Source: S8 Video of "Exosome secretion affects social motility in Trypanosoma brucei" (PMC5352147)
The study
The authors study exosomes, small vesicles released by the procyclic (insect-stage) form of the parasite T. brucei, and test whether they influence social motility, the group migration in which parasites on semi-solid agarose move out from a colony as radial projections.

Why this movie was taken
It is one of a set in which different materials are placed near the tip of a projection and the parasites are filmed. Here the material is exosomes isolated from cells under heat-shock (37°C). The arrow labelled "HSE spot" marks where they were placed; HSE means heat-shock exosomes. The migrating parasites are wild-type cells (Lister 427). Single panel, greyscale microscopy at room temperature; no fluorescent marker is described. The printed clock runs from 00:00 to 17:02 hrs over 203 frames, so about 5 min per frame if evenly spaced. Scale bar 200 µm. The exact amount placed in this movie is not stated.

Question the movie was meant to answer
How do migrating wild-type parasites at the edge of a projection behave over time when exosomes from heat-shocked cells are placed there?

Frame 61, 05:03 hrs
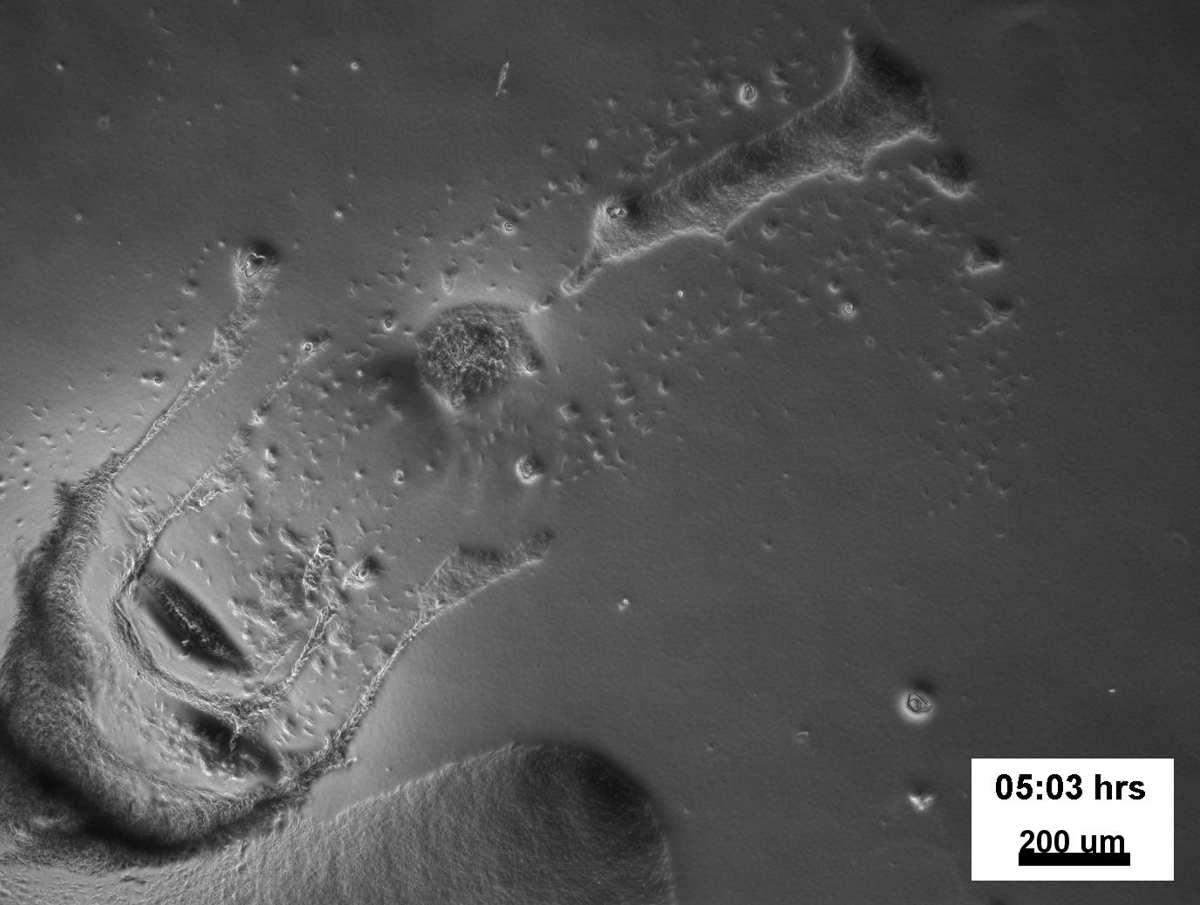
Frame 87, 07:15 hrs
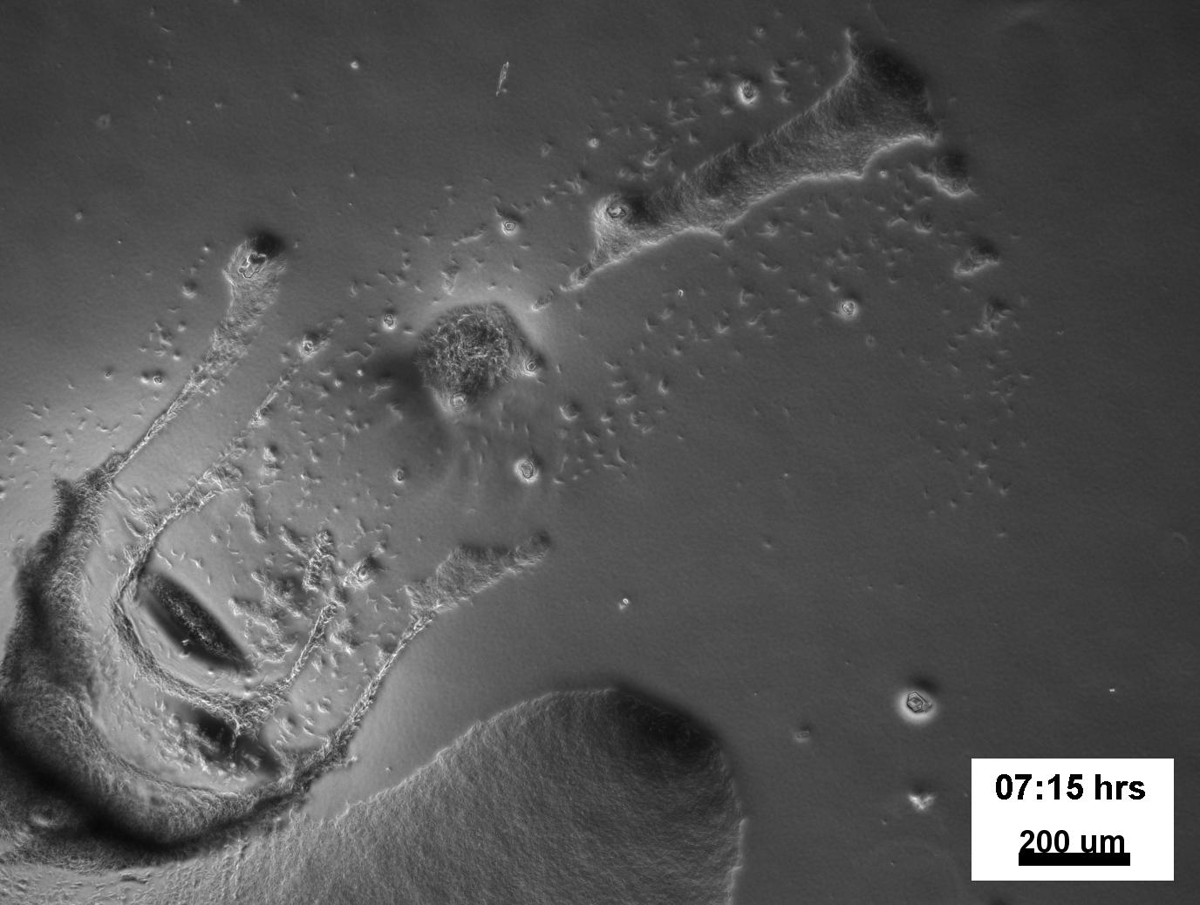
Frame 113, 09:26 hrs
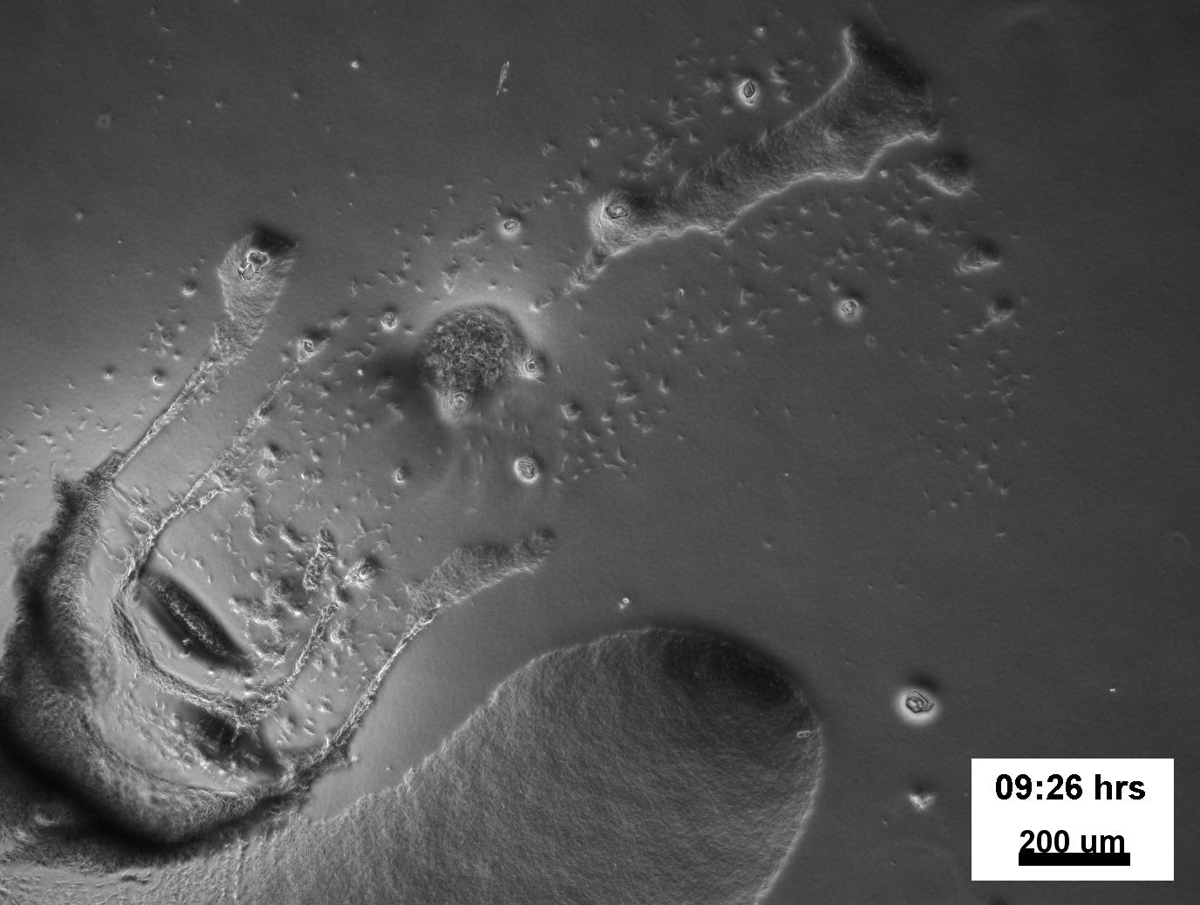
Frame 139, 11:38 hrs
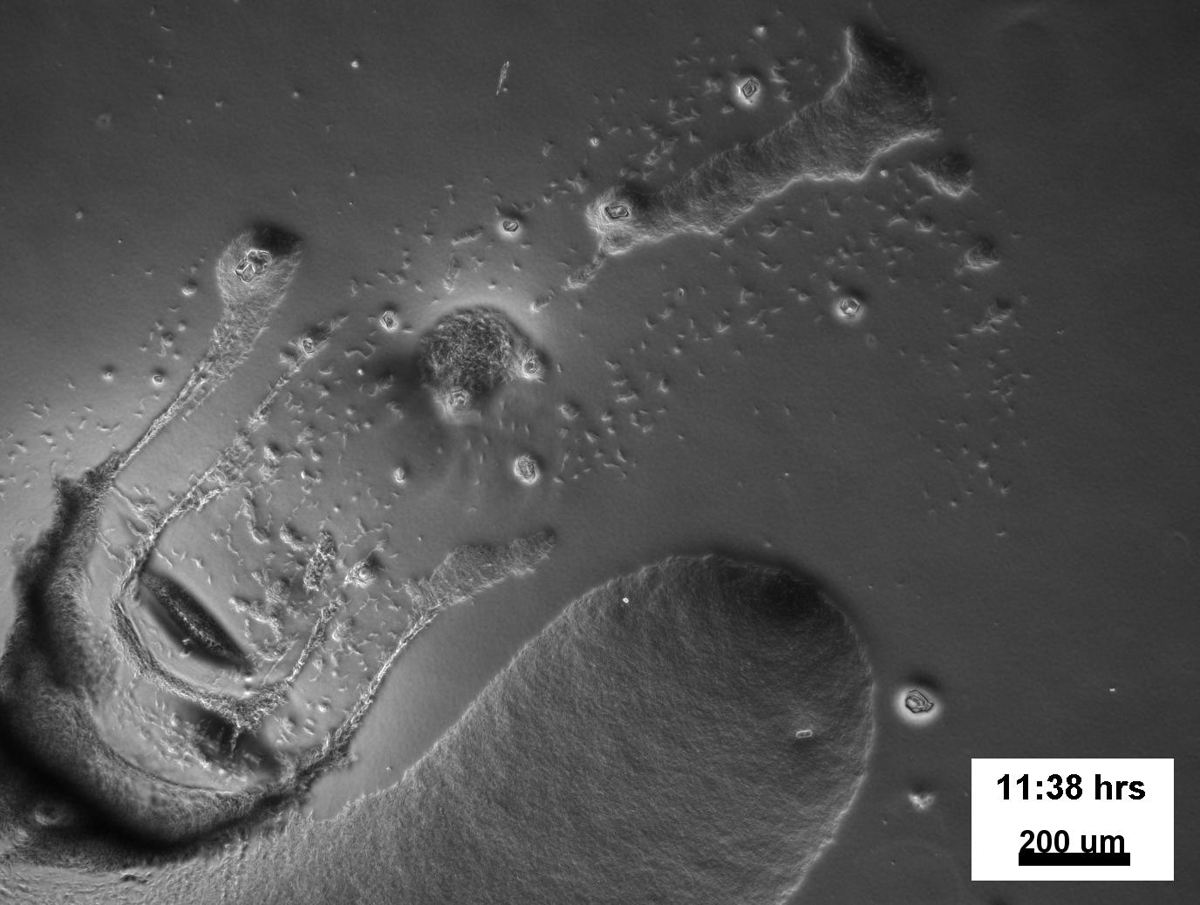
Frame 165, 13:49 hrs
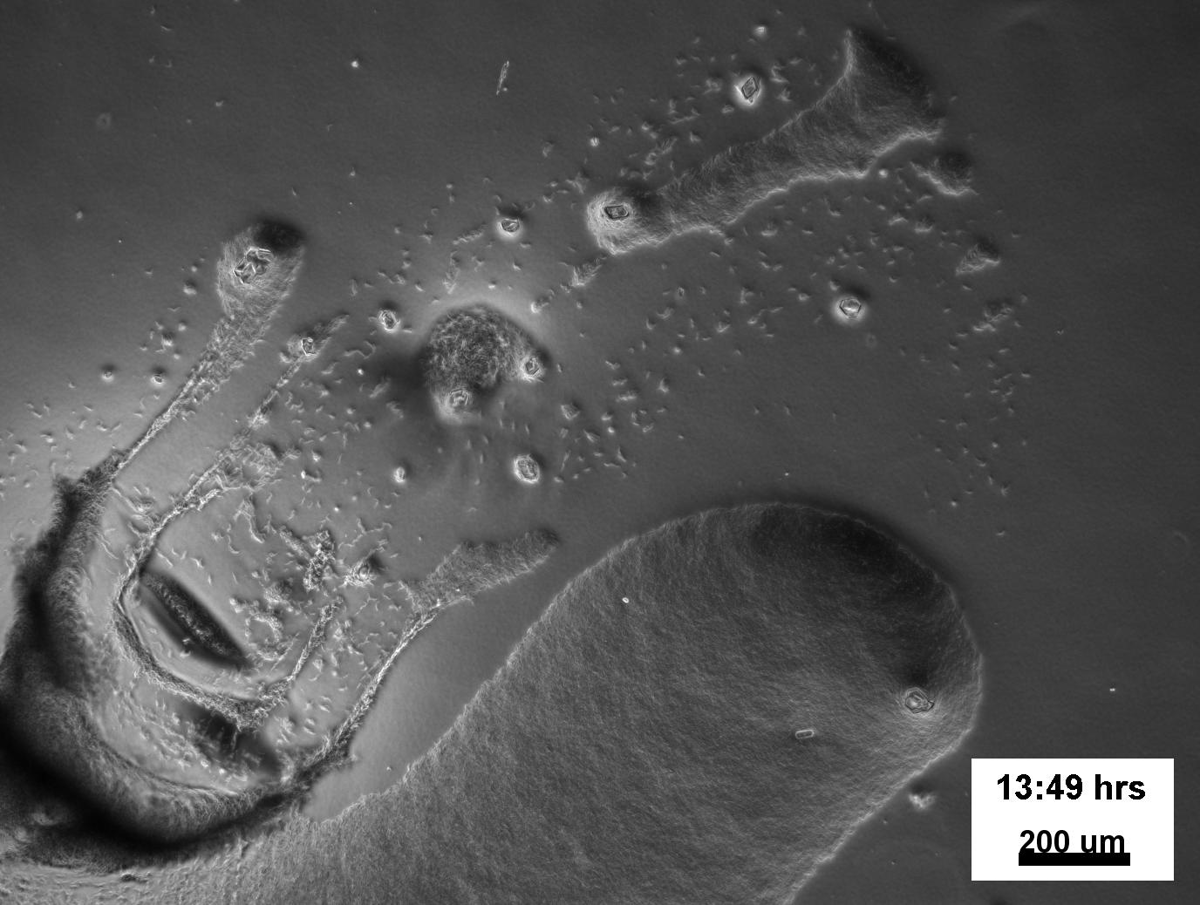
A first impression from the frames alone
Approach between lobe and band slows into a thin open channel that never closes, even after the lobe has passed the tip. Frames show the gap shrinking from roughly 360 to 95 µm by 11:38, then more slowly to about 45 and 30 µm, and staying open at 17:02. The lobe's apex moves past the tip, and the flank does not fill the free space behind it. Simple bypass explains the slowing. It explains less well why two sets of motile parasites stay a cell length or two apart without one bridge. The lobe merged with a crystal readily, so its film can fuse. Inference: very short-range mutual inhibition (pH, secreted factors or vesicles trapped in the band), or a ridge or dry strip between two film edges.

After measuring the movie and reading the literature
Gap stays open because projection sides stop widening
A thin bare strip stays open between a growing finger of parasites and an older parasite band, but the finger's other side, facing bare agar, slows about as much, so mutual avoidance is not needed to explain it.

Procyclic trypanosomes on soft agarose spread as fingers. In this movie one broad finger (the lobe) passes a band of parasites left around the exosome spot. The space between them shrinks, slows and stays open. The first reader suggested mutual inhibition or a physical barrier.

The strip is real, in one event. After the stage shift at frame 61 the view is stable. The gap at the band's tip falls from 271 µm at frame 61 to 69 at 139 and 24 at 202 by motion; raw intensity in frame 203 gives about 31-40 µm. But lobe and band are already joined at the base, so this is a blind wedge, and it was still narrowing slightly at the end.

The useful control is the lobe's opposite side, which faces bare agar. Both sides slow along similar saturating curves while the apex keeps about 75 µm/h. Comparing the sides at equal distance behind the apex gives an answer that depends on the assumed growth axis: at 45 degrees the band side is the faster, at 55 degrees it is slower in some bins, for example 9.3-9.5 against 11.7 µm/h. A modest band effect therefore cannot be ruled out. A test less sensitive to this compares the band-facing side with itself: under 60 µm from the band it is not consistently slower than at 60-130 µm, though with only 3-5 near sampling lines per bin. In untreated S5 the cap advanced about 380 µm while each side moved about 30-40 µm or less. S13 looks similar. So stalled sides without a close neighbour appear in 2 of 5 other movies opened.

The crystal is a poor comparison: an advancing front joined it abruptly between frames 142 and 143, whereas the band lies beside a stalled side.

The behaviour is in print. PMC2813273 reports that projections advance only at the leading edge, although cells at the lateral edges move freely, and that neighbours run parallel without crossing. The source paper says that migrating populations never mix, and S10 shows neighbours apart. None of its opened figures (10, 11, 12) shows S8 or this gap.

Seen: the gap, the stall on both sides, and the join at the base. Inferred: that ordinary finger growth explains the strip, about 80%. Untested: why sides stall, and whether contact is inhibited below about 40 µm or by a dry strip, since no advancing front came that close and there is no replicate.

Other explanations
1. Short-range mutual inhibition (pH, secreted factor, vesicles). Predicts stronger slowing the nearer the band; not seen between 60-130 and under 60 µm. Not excluded: a modest effect hidden by the choice of axis, or one acting only below about 40 µm. About 10%. Tests needed but impossible here: killed or exosome-deficient bands, pH indicator, replicates, frames after 17:02.
2. Ridge or dry strip between film edges. Cannot be tested without surface profilometry. About 7%. The crystal does not decide between rivals: the advancing front joined it abruptly between frames 142 and 143 (wet meniscus inferred), while a second particle beside the slow flank was reached only gradually by frame 203.
3. Drift or segmentation artefact: excluded as the cause of the open strip.
A general repellent or self-made acid acting on all flanks is compatible with the main explanation and was not tested.

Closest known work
PMC2813273 (opened), the nearest: single leading edge, constant-width proximal region, lateral edges that do not advance, parallel projections that do not cross, and avoidance of contact. Same: stalled flank and side-by-side non-fusion. Different: no exosome-dispersed band and no gap of tens of µm measured. What is left as new is only that one measured gap.
PMC5352147 (source, opened): populations never mix.
PMC8807625 (opened): communities reorient to avoid contact; parasite-made acid repels early procyclic forms; a possible mechanism, untested here.
PMC13489481, PMC11653114 (opened): models and shape metrics of finger growth; the passages read do not measure such a gap.
PMC8857193, PMC5996272 (not opened, search result only): boundaries between bacterial swarms; analogy only.

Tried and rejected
My first report said the band-facing flank is never slower than the bare-agar flank; the axis test in a check contradicts that and the claim is withdrawn. Texture and darkness masks falsely closed the narrow strip. The first minimum-gap run gave a false 2 µm from frame 170 because lobe pixels entered the band region, and border erosion spoiled its flank profiles; both corrected in a check. Its 'connected' test is not used; the join at the base rests on the view. A jump in one left-flank trace at frame 202 is a mask error, excluded from speeds by jump rejection.

